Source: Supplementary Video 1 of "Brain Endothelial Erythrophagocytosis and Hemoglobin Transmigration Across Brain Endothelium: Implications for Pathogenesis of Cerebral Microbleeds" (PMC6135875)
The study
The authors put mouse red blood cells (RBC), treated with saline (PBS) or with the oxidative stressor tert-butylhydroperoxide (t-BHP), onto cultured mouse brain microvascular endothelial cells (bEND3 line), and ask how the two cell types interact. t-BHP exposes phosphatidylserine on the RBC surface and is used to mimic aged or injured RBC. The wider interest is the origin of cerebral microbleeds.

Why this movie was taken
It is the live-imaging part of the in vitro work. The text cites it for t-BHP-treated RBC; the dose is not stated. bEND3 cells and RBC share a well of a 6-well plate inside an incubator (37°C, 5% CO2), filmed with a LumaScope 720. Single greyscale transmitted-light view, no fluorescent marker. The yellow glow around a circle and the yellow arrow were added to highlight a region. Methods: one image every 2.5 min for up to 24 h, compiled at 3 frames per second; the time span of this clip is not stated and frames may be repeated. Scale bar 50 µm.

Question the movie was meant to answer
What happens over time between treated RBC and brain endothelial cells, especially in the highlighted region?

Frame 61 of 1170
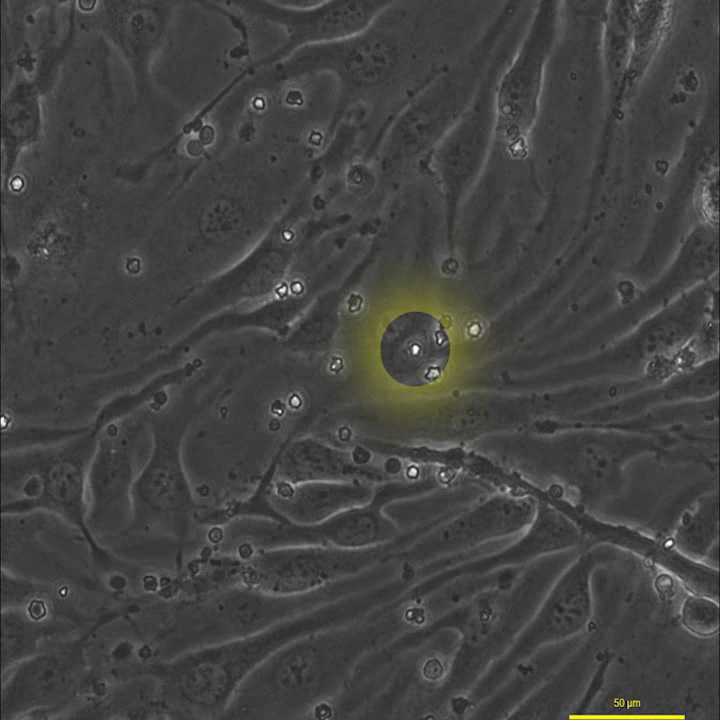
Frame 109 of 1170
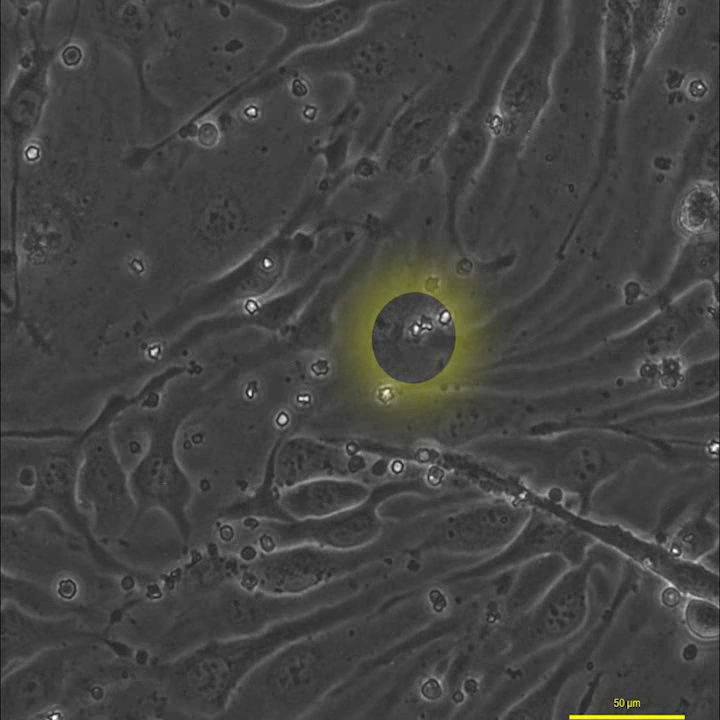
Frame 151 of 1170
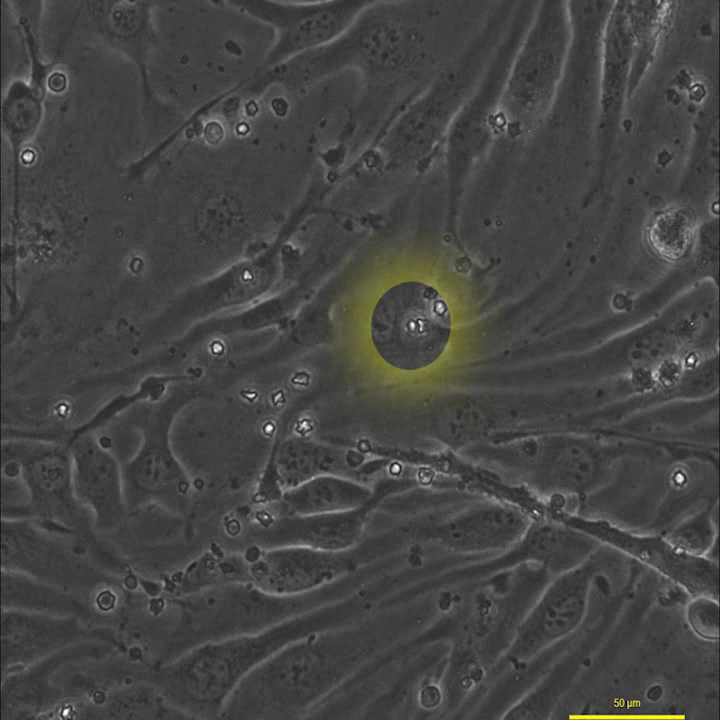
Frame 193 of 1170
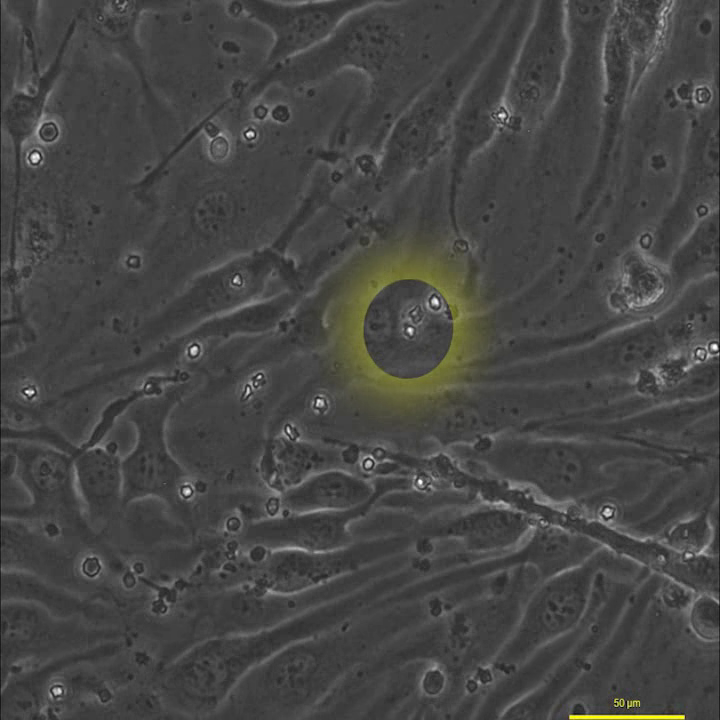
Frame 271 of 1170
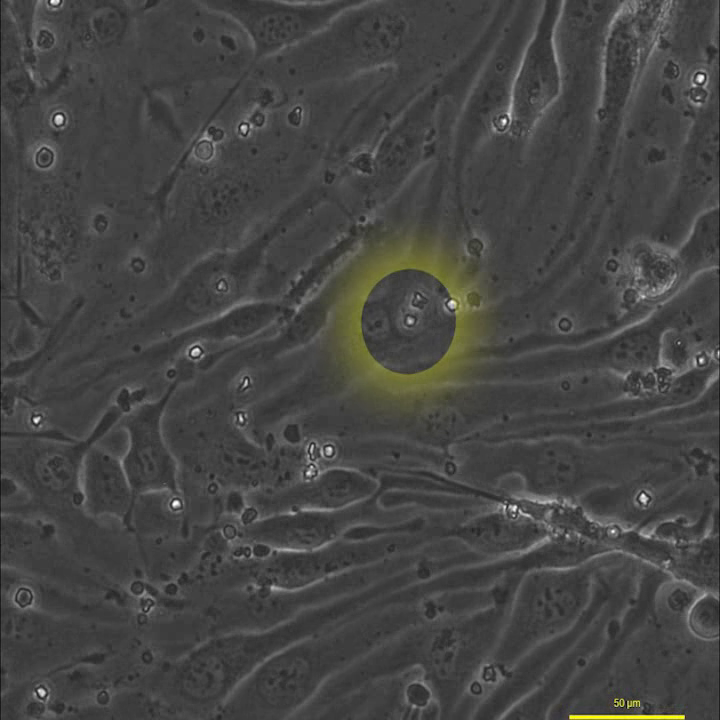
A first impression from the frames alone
Two red cells settle over one nucleus, travel with it, dim at different times and shrink in place. Seen: the highlighted cell slides onto the nuclear area by about frame 45 and the companion joins by about 109. Both stay while a bright third cell swings freely and is lost in the wash near 597. The highlighted cell dims from about 220 and the companion later (by 373). Both then fall to small dark bodies without leaving, while the nuclear area and the highlight shift upward. Known: in endothelial and phagocytic cells, engulfed cargo often ends up beside the nucleus and is degraded there. Inference: the change from rocking and pivoting (109-434) to rigid co-movement (about 454-535), together with dimming, could mark the passage from surface tether to firm attachment or uptake. A measurable drop in relative motion might time that step without any label. Slow lysis and flattening on the cell surface remain possible.

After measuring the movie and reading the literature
Two red cells fade over an endothelial nucleus
Two oxidised red blood cells settle over the nucleus of a brain endothelial cell, stay there for hours and fade, but the apparent loss of wobble is mostly what fading alone would give, so the clip cannot tell surface attachment from engulfment.

What cannot be settled comes first. No depth data, outside-only label or control movie exists here, so whether these cells are inside the endothelial cell is untested. The proposed motion test was run and came out mostly against the claim. All statements concern one pair of red cells.

The basic sight is real. The compact cell is over the nuclear area by about frame 45 and its crenated companion joins by about 107. Both stay (2 of 2) while the third cell is gone by 599. The number of bright cells lost at that moment is not exceptional for the movie, so a 'wash' rests on inspection. The compact cell's core falls smoothly from about 185 to 22 grey levels, half-time about 134 file frames, roughly 70 min. The companion flickers as it tumbles. Their ends differ: the compact cell becomes a faint ring that slips off the nuclear edge at 705-715; the companion becomes a dark disc that does not shrink before about 815, and later cannot be told from a nucleolus.

The loss of wobble is weak evidence. Rotation per step reads 20 degrees early and 4-5 degrees at 454-594. But the early tumbling pair, dimmed to late contrast on real nuclear background, reads only 5.5-7.4 degrees. Large steps are 3 of 27 late, against 9 of 22 in one control (p = 0.02) and 5 of 22 in the other (p = 0.44). Motion reads higher again after 598, and step size against the neighbouring nucleus never fell.

Fading is not a clean marker of uptake, but neither is it uniform. Of four isolated comparison cells, one with no nucleus visible beneath it fades as fast as the compact cell (half-time 107 against 146 frames), two fade more slowly (283 and 345, against 104 and 121), and one does not fade. Fading therefore does not need a nucleus, yet the compact cell fades faster than three of four, and an effect of uptake or position stays open. Steady background and registration make focus drift unlikely.

I favour durable attachment with slow change in shape or content, about 50%, with uptake at about 40%. The paper's stained and confocal images show engulfed cells by nuclei, and viable cells with no extra free haemoglobin weaken simple lysis.

All six figures were opened; the passages read cite this video for adhesion and engulfment without a time course. The same group later placed 12-15% of such cells at the nuclear stain and 26% in endosomes or lysosomes. What is left as new is one pair's fading curve; the label-free clock for uptake is not supported.

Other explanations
1. UPTAKE of one or both, then breakdown near the nucleus (about 40%). For: authors' reading; retention; A fades faster than 3 of 4 comparison cells; RBC viability above 90% and no extra free haemoglobin from t-BHP cells (Fig 4D), which weakens simple lysis in the medium. Against: no depth data; 1 of 4 comparison cells with no nucleus beneath fades as fast; motion resumes after 598.
2. JITTER FALL IS MOSTLY A CONTRAST EFFECT (about 75%). For: dimming control. Against: steps of 12 deg or more are 3 of 27 at 454-594 versus 9 of 22 in the 25% control (Fisher p = 0.02); versus 5 of 22 in the 15% control p = 0.44. Steps are not independent and the windows came from the claim.
3. LATE DARK BODY IS A NUCLEOLUS (likely after about 1015, partial before). For: similar dark spots in the neighbouring nucleus. Against: at 657-815 it is larger and smoother than those spots.
4. SLOW LYSIS on the surface (about 10%; included in neither figure above as a separate test). Fits A's ring, not B's dark disc; the viability data argue against a general effect.
5. FOCUS OR CAMERA DRIFT: unlikely. Background and registration are steady and comparison cell C2 stays above 100 until about 571 while A falls to about 27. The third cell stays mostly at 111-169 to frame 535, apart from one reading of 57 that was poorly centred, then falls to 94 and 74, so it is not a lasting contrast with the pair.

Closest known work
Nearest: PMC8365766 (opened, passages), same group, bEnd.3 and tBHP-RBC, fixed at 48 h: about 26% of tBHP-RBC in EEA-1/LAMP-1 vesicles, about 12-15% at the nuclear stain; attached RBC fewer 72 h after medium change. Same: location and breakdown. Left as new here: only a live fading curve for one pair, without knowing whether it is inside.
PMC13163024 (opened, passages): oxidised human RBC on SK-HEP1 endothelial-like cells, 2-min live imaging; RBC aligned around nuclei after washing; uptake within minutes by rounded cells. Differs: fast, no jitter measure in the passages read.
PMC7671188 (opened, passages): live uptake of microspheres and fibrin by HUVEC, actin cup in 2-4 h, cargo retained. Not red cells.
PMC10647121 (opened, passages): stalled t-BHP RBC in vivo.
PMC6135875: source, opened. PMC2912387: listing only, infected-RBC engulfing by brain endothelium.
One search for target wobble or immobilisation before engulfment found no match, a limited negative.

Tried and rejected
Results against my reading: (a) on one hand-picked comparison cell I first took fading to be the same everywhere; the count of 4 corrected this to 1 of 4 as fast as A, 2 of 4 slower, 1 of 4 none. (b) Jitter against the 25% control leaves a weak excess, p = 0.02.
Methods that failed: pair angle by centroid showed no late fall (mean step 17.3 deg at 454-536), but the tracker is unreliable at low contrast. The wide-mask rotation fit showed a fall but included the steady nuclear rim. Motion relative to the neighbouring nucleus did not fall (A 2.3-2.8 px per step before 536, 3.6-6.1 after), limited by the same tracker. Automatic bright-core tracks merged cells and debris. The printed 'first5/last5' values in a check are y positions, not brightness, and were not used. Core loss at 595-599 was 0.51 against a median of 0.29 and a maximum of 0.71, so the clearance is not exceptional by count and rests on inspection. One comparison strip was mis-aimed (row 1). The tracker in a check is loosely centred on C0 and C3, and C3's brightness varies with tumbling.

